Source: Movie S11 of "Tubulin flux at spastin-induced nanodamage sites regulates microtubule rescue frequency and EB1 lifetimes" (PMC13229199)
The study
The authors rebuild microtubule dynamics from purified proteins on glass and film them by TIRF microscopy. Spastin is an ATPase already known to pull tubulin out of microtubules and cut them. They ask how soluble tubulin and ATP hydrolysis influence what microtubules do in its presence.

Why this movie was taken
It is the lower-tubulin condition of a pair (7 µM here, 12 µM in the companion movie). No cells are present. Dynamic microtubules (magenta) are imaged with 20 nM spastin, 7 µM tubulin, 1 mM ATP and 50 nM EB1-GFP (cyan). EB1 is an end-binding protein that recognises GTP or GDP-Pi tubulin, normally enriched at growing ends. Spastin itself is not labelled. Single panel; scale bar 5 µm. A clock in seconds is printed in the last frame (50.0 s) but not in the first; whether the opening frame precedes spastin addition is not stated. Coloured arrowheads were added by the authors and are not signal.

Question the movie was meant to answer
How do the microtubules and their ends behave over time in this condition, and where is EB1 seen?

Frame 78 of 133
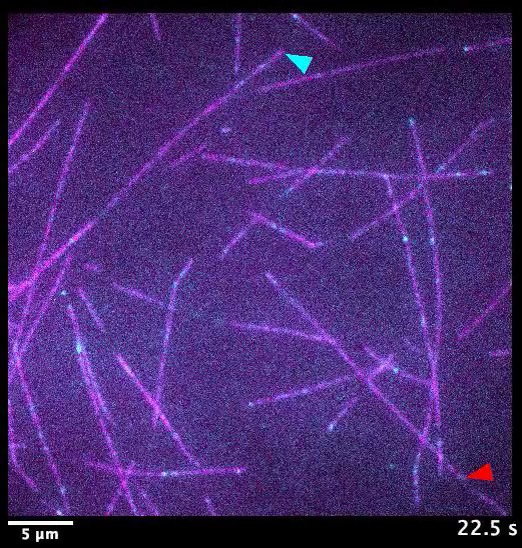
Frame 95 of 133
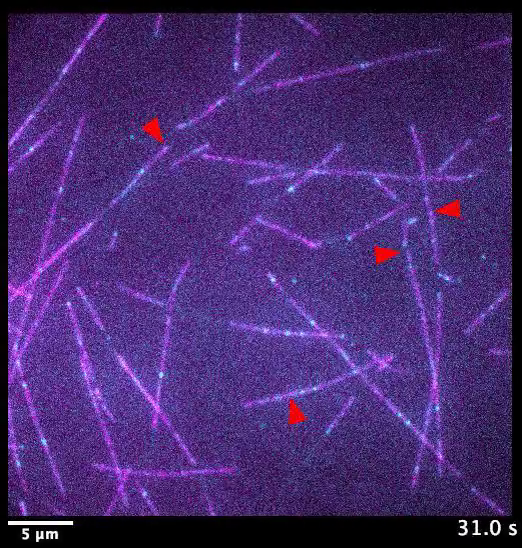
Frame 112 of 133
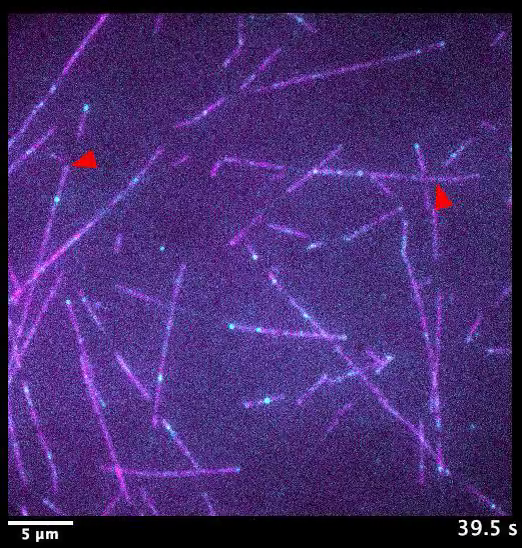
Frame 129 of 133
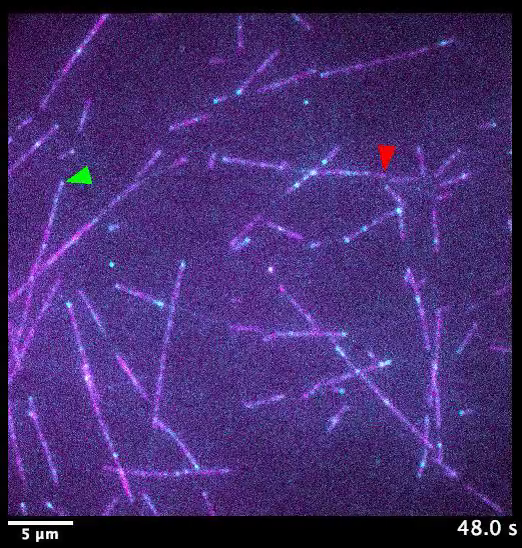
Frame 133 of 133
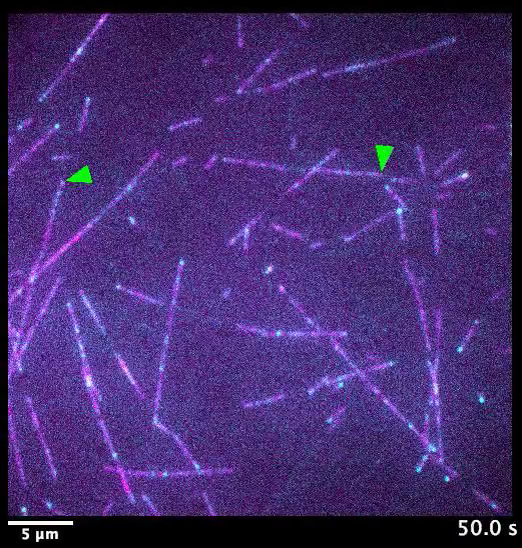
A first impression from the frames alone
Two ends from different microtubules appear to join into one bent filament. Seen: after the diagonal parts near its crossing with the upright, the upper end of its lower piece lies beside the upright's lower end with a small separation (39.5-46 s). By 48-50 s the two ends meet and look like one continuous filament with a corner, with some EB1 at the junction at 50 s. The notes did not discuss this. Known: microtubules can anneal end to end if polarity matches. Inference: severing creates many ends close together, so fragments might join partners other than their original ones. Two touching ends below the resolution limit would look the same.

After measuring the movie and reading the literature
Cut microtubule tip touches another microtubule's end
In the last 2.5 seconds a cut microtubule's free tip swings onto the end of another microtubule and stays there, but similar contacts in these movies reopen or slide past each other, so fusion is not shown and temporary sticking is more likely.

What cannot be tested comes first. This is one event, followed for six frames, in a movie without polarity marks or a second tubulin colour. Whether the two lattices fused is unknown, and so is what holds them.

The observation itself is sound. In the lower left of Movie S11, a cut diagonal piece and the lower end of an upright microtubule are apart in 15 of 15 frames from 112 to 126. Between 127 and 128 the diagonal's tip swings about 0.3-0.4 um sideways while its base stays still. The gap is then filled in 6 of 6 frames to the end. A second path measure separates before from after less cleanly. EB1 at the contact rises about two-fold, with slight overlap of ranges. Frame differences are steady, so this is no splice or focus jump.

Staying bent suggests that something holds the tip. It does not distinguish fusion from sticking. I therefore followed five other contacts, picked by eye. Four did not behave as stable end-to-end joints and one was unclear. A V corner in S11 looked continuous for 19 s and then opened. A three-filament node in S11 touches intermittently. In S12 a tip sits on another filament's side, parts, and returns, and two nearly aligned ends meet and slide past each other. Before spastin, ends already meet in corners in both movies. So such corners do not require severing, and 2.5 s is too short to call fusion. Against this reading, the target never reopened and its EB1 rose. The shorter-than-expected path and the stub suggest contact on the upright's side, but only near the resolution limit. Polarity is unresolved.

My inference, at about 70%, is that a tip freed by cutting fluctuated onto its neighbour and stuck. The authors state that severed filaments fluctuate once unpinned, that many become bundled after three minutes, and that the buffer contains methylcellulose. Other crowders and an ATPase-dead spastin bundle microtubules side by side; neither cause was tested here.

Figs. 3, 5, S5, S6 and S7 show rescues, EB1 and end stability, not joined corners, and keyword reading found no mention. The nearest opened paper shows annealing over hours in taxol-stabilised microtubules, proved with two colours. What remains new is one short contact of uncertain kind. Interest is low.

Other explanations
End-to-end annealing of unlike fragments, about 0.15. For: gap filled in 6 of 6 frames, bend held, EB1 raised, stub not distinct in 131-133. Against: sharp corner, slight length deficit, 0 of 5 comparators shown to fuse. Polarity is unresolved: EB1 before perfusion marks the upright's top (62 a.u. against about 15 on its shaft), but the lower corner also had an EB1 spot (66 a.u.), and the cut piece has EB1 at both ends (67-74 upper, 88 lower).
Two tips close together by optical coincidence with no link, about 0.12. For: separation is below the resolution limit. Against: the tip stays displaced and the filament bent in 6 of 6 frames.
Growth alone closing the gap, about 0.03. Against: roughly 0.4-0.5 um in 0.5 s, against about 1 um/min plotted in Fig. 5D.
Splice, drift or focus, below 0.01: frame differences steady at 20.4-20.8.

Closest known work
Nearest opened: PMC4999061 (passages). Same idea: separate microtubules join end to end, shown with two colours. Differs: taxol-stabilised, no severing enzyme, length rising over 6-24 h. Left as new here: only one tip contact, of uncertain kind, within seconds and after severing.
PMC13229199 (source): fluctuating fragments and later bundling; no tip joining.
PMC3521757 (passages): ATPase-dead spastin E442Q bundles microtubules; a mutant, and side by side.
PMC8264947 (passages): PEG and Pluronic bundle microtubules by depletion; not methylcellulose.
PMC7280784, PMC8798045: search abstracts only; lattice repair.
PMC6510489: tried, not available.

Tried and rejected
My first draft said the S11 node held three filaments continuously from about frame 94; frame-by-frame viewing shows intermittent gaps, so that was withdrawn. It also treated the S12 side contact as unbroken; it parts at frame 60 and near 110. Tip fitting along the diagonal was bistable and its growth slopes are not used. First kymographs used wrong coordinates, replaced by a check. The stub box reads about 39 a.u. before and after, but the bent arm enters it, so it is not decisive. EB1 polarity inconclusive. First script failed on an import. Not done: a systematic count of all contacts, a no-spastin time course, and scoring of S6.

